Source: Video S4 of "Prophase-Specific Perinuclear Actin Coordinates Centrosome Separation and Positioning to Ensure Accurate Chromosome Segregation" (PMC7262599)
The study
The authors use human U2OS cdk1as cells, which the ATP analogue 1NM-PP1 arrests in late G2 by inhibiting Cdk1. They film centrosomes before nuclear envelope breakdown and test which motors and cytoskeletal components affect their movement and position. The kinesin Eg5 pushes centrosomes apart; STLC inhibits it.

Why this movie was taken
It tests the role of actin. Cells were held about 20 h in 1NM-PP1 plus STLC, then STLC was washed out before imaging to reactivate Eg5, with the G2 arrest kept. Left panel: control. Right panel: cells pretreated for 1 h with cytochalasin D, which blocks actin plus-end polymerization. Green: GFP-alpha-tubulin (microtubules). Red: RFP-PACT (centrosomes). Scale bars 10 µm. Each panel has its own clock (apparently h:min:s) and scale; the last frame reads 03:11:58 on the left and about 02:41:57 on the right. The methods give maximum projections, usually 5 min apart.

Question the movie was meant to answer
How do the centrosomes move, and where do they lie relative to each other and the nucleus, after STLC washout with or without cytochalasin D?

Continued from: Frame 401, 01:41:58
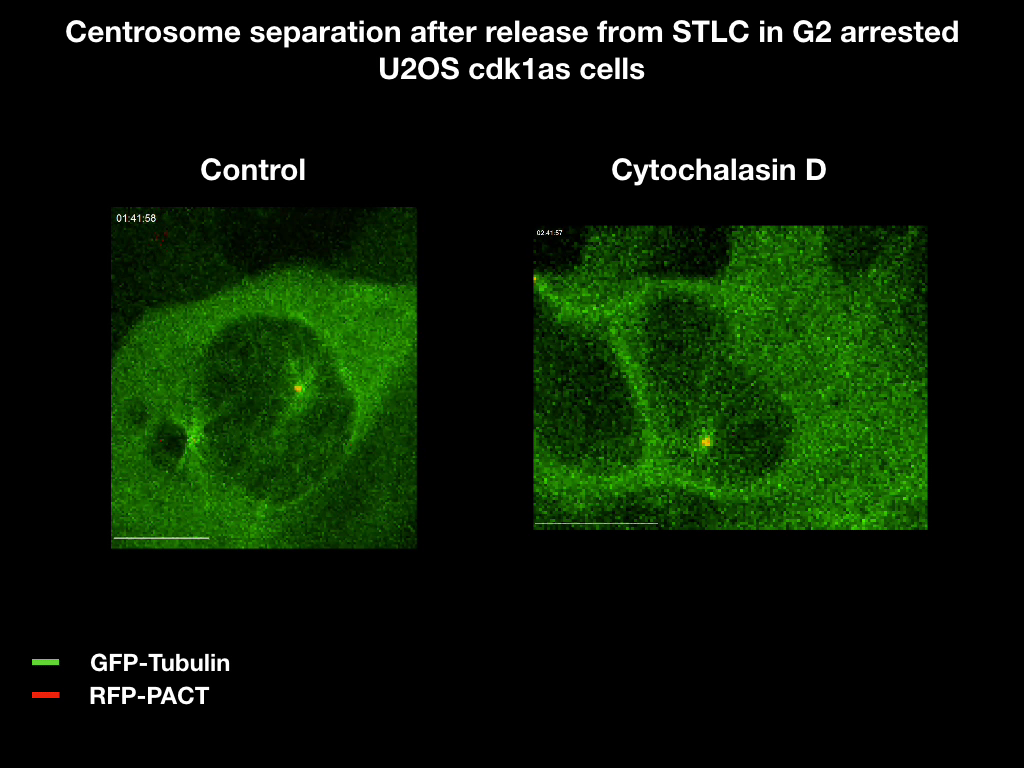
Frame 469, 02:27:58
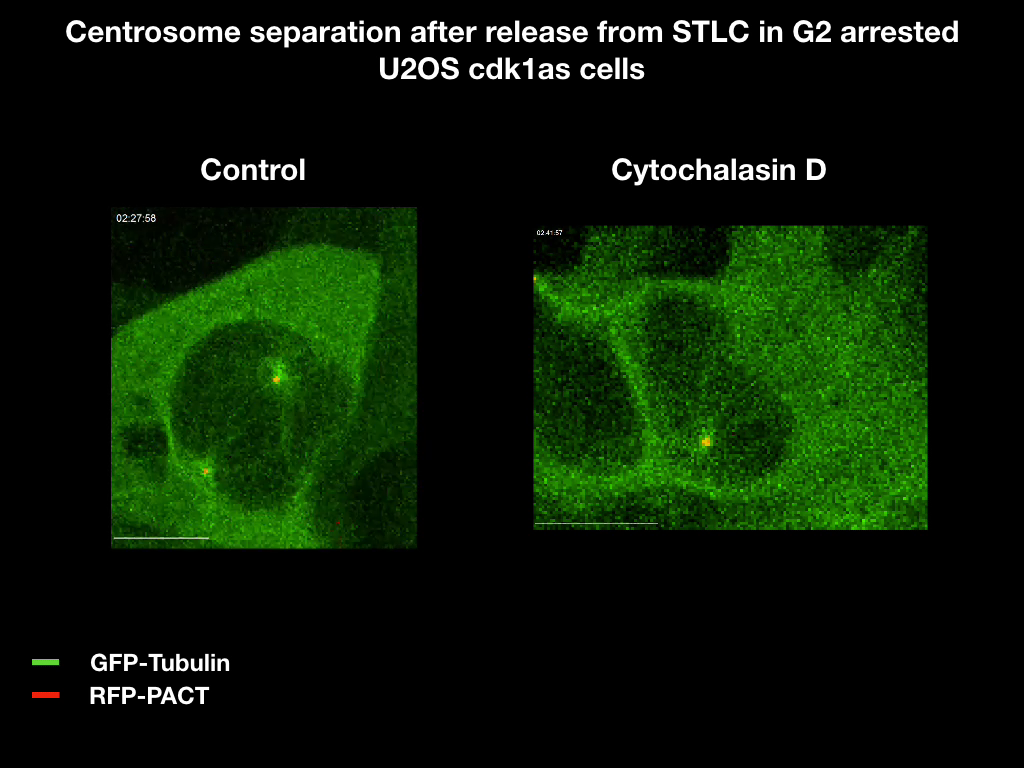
In the control cell, the centrosomes stop gaining distance but keep repositioning around the nucleus. The PACT foci fluctuate between about 11 and 13 µm apart and end near 12 µm. Separation has therefore held roughly level for an hour, which fits balanced outward and inward forces better than the brief pause I suggested.

From about 124 min the axis joining them turns by nearly 30°, and both centrosomes take part. The edge centrosome slides about 2.5 µm along the large nucleus into a shallow notch, while its partner over the nucleus moves about 4 µm the opposite way. A tubulin bundle trails back along the nuclear margin toward the small lobe, whose centre is now 7 to 8 µm from the edge centrosome, up from about 2.5. Opposite shifts at nearly constant spacing look like a pair turning as a unit, as rotation of the large nucleus would produce; motors moving each tethered aster along the envelope remain possible. The small lobe does not turn with them, strengthening the micronucleus reading.

The cell border also draws inward, so cell-shape change may contribute. The cytochalasin cell's wider separation remains a one-cell contrast.

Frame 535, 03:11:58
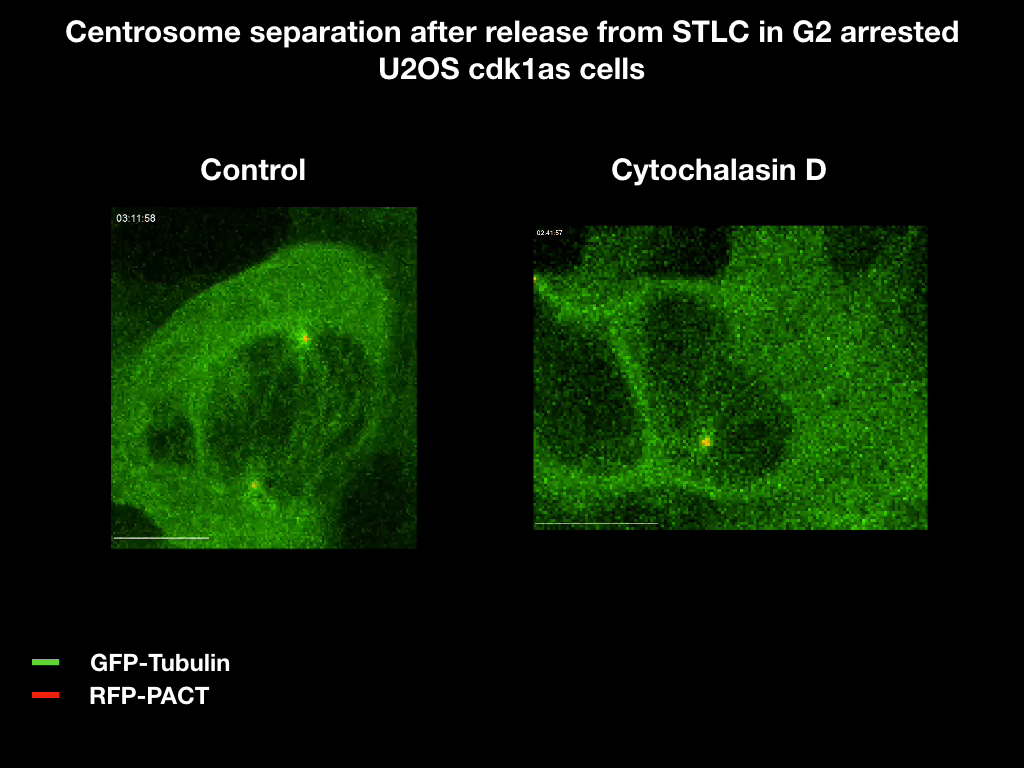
In the control cell, the centrosomes resume separating and end at nearly opposite sides of the nucleus, so the hold I attributed to balanced forces was a long pause after all. The PACT foci part from about 12 µm at 148 min to 14 µm by 162, pause again, reach 16 µm by 176, and stay at 16 to 17 µm through 192 min.

Both centrosomes travel about 5 µm, but the nucleus and its small companion drift 3 to 4 µm in the same period. Relative to the nucleus, the centrosome over it does most of the work, reaching a notch in the far margin, while its partner slides about 2 µm along the opposite edge. Bundles extend from the travelling aster over the nucleus, apparently along a groove between lobes. Eg5 acting on long, sparse overlaps, dynein pulling asters along the envelope, or both could drive this; neither motor is seen. The nucleus still largely excludes tubulin, consistent with continued G2 arrest.

Both cells therefore separate widely, in bursts. The control pair stays at the nucleus, whereas one cytochalasin centrosome left it; whether actin restrains that detachment needs more cells.

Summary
Eg5 normally slides antiparallel microtubules to part two asters, while envelope- or cortex-bound dynein can also pull them. Here STLC washout lets Eg5 restart while Cdk1 inhibition holds the nuclear envelope intact.

In the control, the RFP-PACT foci stay about 1 µm apart within one shared aster until 54 min. They reach nearly 11 µm by 86 min, hold near 11 to 13 µm until about 148 min while the pair's axis turns, and end 16 µm apart at nearly opposite nuclear margins by 192 min.

In the cytochalasin D cell, the pair first appears as one focus near 8 min and opens from about 36 min. It reaches 5.5 µm by 60 min, stays near 5 to 6 µm until about 96 min, and is about 19 µm apart by 152 min. One centrosome stays at the nuclear waist; the other travels past the neighbouring nucleus.

Early movement fits recovering Eg5. Eg5 probably still matters later: in another G2-arrested cell of this study, inhibiting Eg5 lets centrosomes roughly 10 µm apart come together in about an hour. Dynein may help, since in other cells Cdk1 inhibition only partly removes it from the nuclear envelope [PMC10140047]. Motors were not visualized here.

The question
After washout, centrosomes separate in bursts and often lopsidedly, with or without cytochalasin D. Normal actin assembly is therefore not strictly required for wide separation, provided the drug worked; no actin marker confirms this. The control pair goes from unseparated (17:58) to 11 µm (1:25:58) and nearly opposite nuclear sides (3:11:58). The cytochalasin pair reaches 11 µm (2:05:57) and at least 19 µm (2:41:57), with one centrosome away from its partner's nucleus. Two further G2-arrested cells without cytochalasin, filmed for this study, also end with both centrosomes over or at the nucleus. Such cells can carry a ring of actin around the nucleus, so an inward, nucleus-centred actin restraint is a reasonable guess.

The movie answers partly: clearly that separation occurs, but not whether actin alters its speed, timing or final position. There is one cell per condition, depth is projected, washout-to-imaging delays are unknown, and the outer cytochalasin centrosome reaches the field's edge.

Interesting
1. Microtubule bundles lie in nuclear clefts. Their loss coincides with softening of the cleft (cytochalasin 52 to 54 min; control fold by 8 min), and in the cytochalasin cell a bundle returns as the waist deepens again (144 to 152 min). Microtubules may hold envelope folds, perhaps through dynein. Moderate confidence in the association, low in cause, since rotation or focus could mimic it. Test with an envelope marker, 3D imaging, and nocodazole or dynein inhibition.

2. Separation pauses, then resumes long after the asters part, in both cells. This probably reflects a shifting balance between Eg5 and inward forces; added dynein pulling is possible. Fairly sure of the pauses, unsure of the mechanism. Test by re-adding STLC or inhibiting dynein during a pause, with 3D tracking.

3. It is unclear whose nucleus the outer cytochalasin centrosome passes. No borders are resolved in this crowded field, so it may have left its nucleus inside one cell or be tracking a second nucleus of a binucleate cell. Low confidence in either. Test with membrane and DNA markers, comparing mono- and binucleate cells with and without the drug.

